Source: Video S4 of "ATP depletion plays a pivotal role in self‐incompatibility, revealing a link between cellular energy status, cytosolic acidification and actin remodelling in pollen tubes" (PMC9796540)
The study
Self-incompatibility (SI) is the rejection of a plant's own pollen. The authors use Arabidopsis thaliana pollen carrying the poppy (Papaver rhoeas) pollen protein PrpS1. Adding the matching poppy pistil protein, PrsS1, to tubes growing in liquid medium induces SI. They study cell energy, cytosolic pH and actin during this response.

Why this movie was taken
To follow cytosolic pH in space and time in one tube of a 'rapid' line after SI induction. The tube expresses PrpS1, the pH sensor pHGFP and the actin marker Lifeact-mRuby2; the display is the pHGFP ratio (405/488 nm excitation, confocal). Colour gives calibrated pH: blue about 5.5, cyan about 6, green about 6.5, yellow about 7, red about 7.5. Single panel; the rounded tip is at the right, the shank extends left. Clock 00:00 to 08:45, apparently min:s, with 36 frames, so about 15 s apart; whether zero is exactly the moment of PrsS1 addition is not stated. Scale bar 5 µm.

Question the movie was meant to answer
Does cytosolic pH change after SI induction, and if so how, when and where in the tube?

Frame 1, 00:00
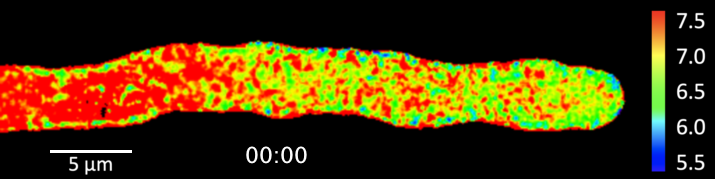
The tube is a single polarised cell that normally elongates only at its dome-shaped apex, where actin-guided vesicles deliver membrane and wall material. In growing tubes generally, protons enter at the apex while plasma-membrane H⁺-ATPases further back pump them out using ATP, keeping the shank cytosol near neutral or slightly alkaline and the tip more acidic. The experiment engages PrpS1 with its matching ligand, PrsS1. In poppy, this pairing triggers calcium influx, cytosolic acidification, actin reorganisation and eventually programmed cell death; here pHGFP asks whether, when and where protons accumulate in an Arabidopsis tube.

At this time point the cytosol is still largely near neutral and graded along the tube: the distant shank reads about 7.5, the region toward the tip is a mixture around 6.5–7.5, and the apical dome averages roughly 6.5–7, with small patches near 6 or below along its flanks. That fits a tube still exporting protons, with a mildly acidic apex, although SI may already have begun, since zero may not mark PrsS1 addition. The fine mottling probably mixes organelle exclusion with pixel-level ratio noise, and the thin high-pH rim is likely an edge effect, so regional averages are safer. One frame cannot show whether the tube is growing.

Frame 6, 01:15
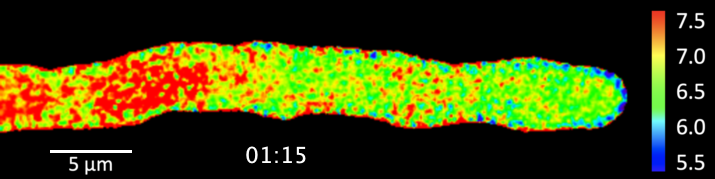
The tube is beginning to acidify along most of its length, so protons are now accumulating faster than the cell exports or buffers them. The apical dome settles near 6.5 by about 00:45, while the cortex around it gains patches at 5.5–6, though the edge pixels remain unreliable. The subapical region loses much of its near-7.5 signal and drifts toward 6.5–7. The shank follows less completely, with its basal part falling toward 7. Probably proton pumping is weakening, perhaps as ATP runs short, or influx is rising; pHGFP cannot separate these.

One alkaline domain persists in the shank and creeps about 2 µm tipward after 00:30. Free protons should even out quickly, so this may be a moving organelle or cytoplasmic mass, with its top readings saturated.

The apex advances only about 0.2 µm in 75 s, where healthy tubes typically extend by micrometres per minute, so elongation has nearly stopped and may have done so before the clock started.

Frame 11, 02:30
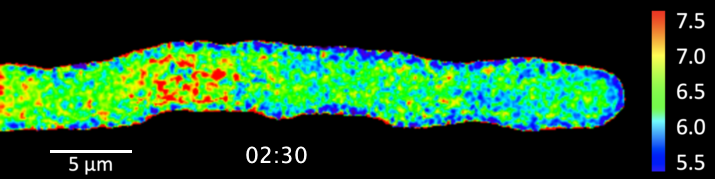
The tube is now acidifying throughout, and proton accumulation is outrunning both export and buffering. The shank, which had kept its high pH best, now falls fastest: its basal part drops from at least 7.2 to about 6.4, most steeply after 01:30, roughly a sevenfold rise in free H⁺. The apical half falls from about 6.5–6.7 to 6.1–6.2, roughly threefold. The tip-to-shank gradient therefore collapses from about 0.8 to 0.3 pH unit. That would fit a loss of proton export, since Arabidopsis tubes lacking plasma-membrane H⁺-ATPases also lose more pH in the shank than at the apex (PMC7224221). Failing ATP supply to the pumps remains a guess.

Patches near 5.5 spread and merge along the cortex, and the flank cortex drops by about 0.8, more than the interior beside it. This would fit protons entering, or no longer being pumped out, across the plasma membrane, although weak edge signal could exaggerate it.

The alkaline shank domain shrinks and breaks up, mainly from its basal side, while its centre shifts about 2 µm tipward. It is therefore not shielded from the acidification; its identity (perhaps a nucleus or an organelle-rich mass) is unknown.

The apex does not advance, so growth has stopped.

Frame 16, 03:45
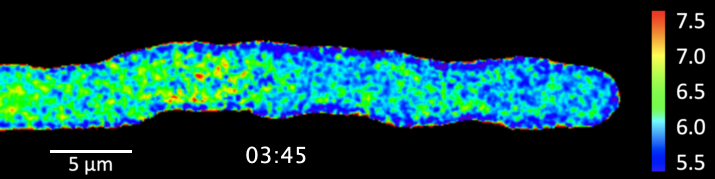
Proton accumulation pauses, then resumes along the whole tube. Until about 03:00 the cytosol roughly holds its pH, with a slight alkaline shift no larger than the usual flicker. From 03:15 the apical half drops to about 5.9, the low-pH cortex near 5.5 thickens along the flanks and dome, and the basal shank falls from about 6.4 to 6.2. Because the drop persists over three time points, a momentary focus shift is unlikely. Buffering or residual pumping may have held briefly before failing, but the movie cannot show which.

The alkaline shank domain now fades largely in place, from about 6.7 to 6.25 on average, leaving scattered flecks above 7, so whatever kept it alkaline is also failing.

The apex retreats about 0.25 µm after 03:00, and the constrictions along the distal tube seem to start moving back with it, though by amounts close to what can be resolved. This might reflect slight turgor loss; there is no regrowth.

In poppy SI, acidification is needed for punctate actin foci: pH 5.5 triggers them and buffering to pH 7 blocks them (PMC7178406). It also favours the caspase-like activity that follows. Neither is visible here.

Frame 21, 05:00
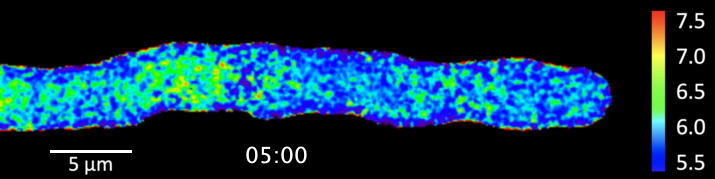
The acidification is now catching up in the shank, while the apical half, already near 5.9, falls only slightly further, to about 5.8. The basal shank drops from about 6.2 to 5.9–6, so the tip-to-shank gradient almost disappears. The tip may be nearing a new balance between influx, buffering and residual export, although pHGFP probably also responds weakly near this low end.

The alkaline shank domain keeps flecks near 7–7.5 until 04:30, then loses most of them and averages about 6.1. It therefore resists longest but follows the rest of the cell, as expected if proton-exporting capacity is failing cell-wide, perhaps through ATP shortage; ATP is not measured here.

The apex retreats another 0.5 µm or so, fairly steadily, while keeping its dome. The bumps and constrictions of the tube outline move basally with it, more so the nearer they lie to the tip, so the tube is shortening along its length as well as at its end. Fading signal could not shift these landmarks. Falling turgor, letting a stretched elastic wall recoil, would probably produce this, although turgor is not measured.

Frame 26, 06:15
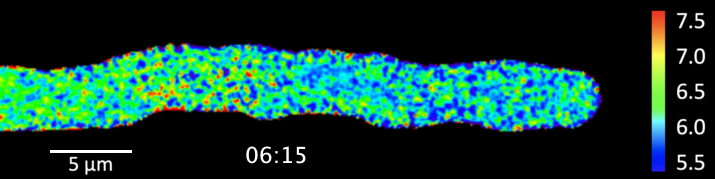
The tube holds its acid state for most of this interval, as if proton influx, buffering and any residual export were near balance. Until 06:00 the apical half stays around 5.8–5.9 and the basal shank close to 5.9–6.

At 06:15 the ratio rises by roughly 0.15–0.2 almost everywhere at once and becomes grainier. A patch just tipward of the shank domain stays smoother, probably because pHGFP signal is stronger there. A cell-wide recovery within 15 s is possible, but falling signal or a focus change seems likelier; later frames must decide.

The shank domain averages only about 6.1–6.2, though still roughly 0.3 above the cytoplasm tipward of it, with a few flecks near 7–7.5. Some local pH difference, or a sensor-poor organelle mass giving noisy ratios, persists there.

The apex retreats steadily by another 0.6 µm, about 1.3 µm since 03:00. The outline landmarks behind it follow, least near the base and most near the tip, and the tube also becomes slightly narrower. The whole visible tube is therefore shrinking, rather than tip cytoplasm pulling back inside a fixed shank. Water loss as turgor falls is a probable cause, but it remains unseen.

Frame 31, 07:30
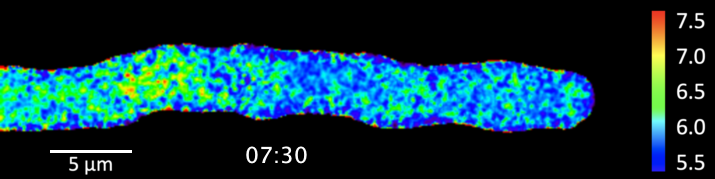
The tube stays acid and does not recover: whatever has tipped proton balance remains in force. The whole-cell rise at 06:15 reverses by 06:30, and a similar grainy rise at 07:00 is gone by 07:15. Such brief, synchronous jumps fit focus or signal changes better than bursts of proton export, so 06:15 was not a recovery.

Between these jumps, the apical half remains around 5.7–5.9 and the basal shank near 6. The dip at 07:15 largely reverses by 07:30, so there is no clear further fall. Influx, buffering and remaining export may be near balance, although pHGFP is close to its lower limit here.

The shank domain still averages about 6.1–6.25, even in the less grainy frames, against about 5.8 in the cytoplasm tipward of it, which favours a small real pH difference over noise. Its tipward part now reads about 5.9, so the domain is narrowing toward the base, only partly because the tube itself is shortening.

The apex withdraws another 0.4 µm or so without regrowth. The constrictions behind it keep moving basally and the tube keeps narrowing slightly, continuing the slow shrinkage of the whole visible tube.

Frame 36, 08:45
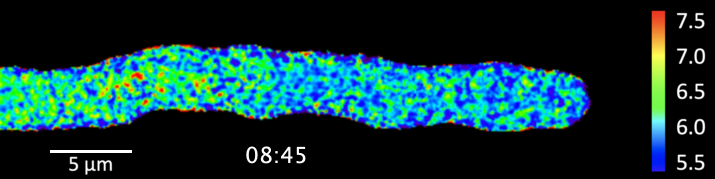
The tube stays at its acid plateau to the end, with no sign of restored proton export. The apical half remains around 5.8–5.9 and the basal shank slightly higher, near 6.1, so a shallow tip-to-shank gradient survives. The dip at 08:30 and the grainier rise at 08:45 match the earlier flicker, so neither is a new phase.

The shank domain, now averaging about 6.1–6.2, is reduced to scattered flecks above 7 among more acidic pixels and hardly differs from the basal shank. Its local pH difference may be dissipating, but noisier ratios from weakening pHGFP signal could look similar.

The apex withdraws only about 0.25 µm more, slower than before, and keeps its dome, while the tube goes on shortening slightly behind it.

Overall, free protons rise roughly eightfold at the apical dome and at least 25-fold in the basal shank, mostly within five minutes. The apical region visibly drops first, but the saturated scale could hide an early fall in the shank, and both pass half of their drop near two minutes. Growth had nearly stopped before most of this, so acidification need not have caused the arrest. Failing ATP-driven pumping remains a plausible but unmeasured cause, and this tube has no untreated phase here.

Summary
A pollen tube grows at its apex using actin-guided secretion, while ATP-driven H⁺ pumps balance proton entry and keep the cytosol near neutral. In this tube, elongation had nearly stopped in the first 75 s. At 00:00 the basal shank read at least 7.5 and the apical dome about 6.8. Protons then accumulated along the whole cell. By 02:30 the apical half was near 6.1–6.2 and the basal shank near 6.4. After a brief pause, by 05:00 they reached about 5.8 and 5.9–6, and stayed close to that until 08:45 apart from short flickers. Free protons rose about eightfold at the dome and at least 25-fold in the basal shank, whose start saturates the scale. An alkaline shank domain resisted longest. From about 03:00 the apex moved back some 2 µm, and the whole visible tube shortened by about 5% and narrowed slightly. Falling ATP supply to the pumps would fit the acidification, but ATP was not measured.

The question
Yes, cytosolic pH falls, by about 0.9 unit at the apex and at least 1.5 in the basal shank. Most of the fall occurs within five minutes (00:00, 02:30, 05:00), without recovery by 08:45; the 06:15 rise was transient. The apical half drops visibly in the first 45 s and reaches low pH first, but partly because it starts lower. Tip and basal shank both pass half of their drop near two minutes, so I would call this cell-wide acidification rather than a wave from the tip. Its lasting effect is to collapse the tip-to-shank gradient, most of it between 01:15 and 02:30. In the companion movie of a normally growing tube, pH stays near 7.4 in the shank and 7.1–7.2 behind the apical rim for 2 min while the tip advances about 1.7 tube widths. That makes SI the likely cause here, though it is another tube, imaged briefly. PrsS1 timing is unstated, but earlier work on this rapid line found a mean pH near 6.0 four minutes after induction (PMC7178406), which fits zero being near addition. Final values lie near pHGFP's lower limit.

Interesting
1. An alkaline shank domain drifts about 4 µm tipward until 02:30, then fades in place, leaving flecks. It may be an organelle-rich mass, vacuole or nucleus whose transport fails; a few spots in it give no usable ratio during the first 30 s, which hints that it is poor in sensor. Its persistence is fairly sure, its identity unknown. Test: nuclear, vacuolar and mitochondrial markers alongside pHGFP.

2. The apex moves back about 2 µm without losing its dome, and constrictions along the tube move back with it, about 0.7 µm near the base and 1.8 µm near the tip. The tube is therefore contracting along its length, rather than the protoplast leaving the wall only at the tip. Turgor loss with elastic recoil of the wall is my best guess. I am confident in the shortening, because landmarks behind a normally growing tip stay in place; the narrowing is less sure, as fading edges could contribute. Test: wall and membrane stains, turgor or osmotic manipulation, and a marker fixed to the coverslip.

3. Growth has almost stopped before most of the acidification. An earlier signal, perhaps calcium or energy loss, might arrest the tip independently of pH: in the companion movie with ATP production blocked by 2-deoxyglucose and antimycin A, a tip growing at about 5 µm/min stops within about 45 s of its time zero. The order is clear here, but the tube may have been stationary beforehand. In the companion actin movie, another SI tube gains actin foci only from about 05:45, when pH here has already reached its plateau. Test: image before and after PrsS1 addition, with calcium and ATP sensors, and clamp cytosolic pH with a permeant buffer.

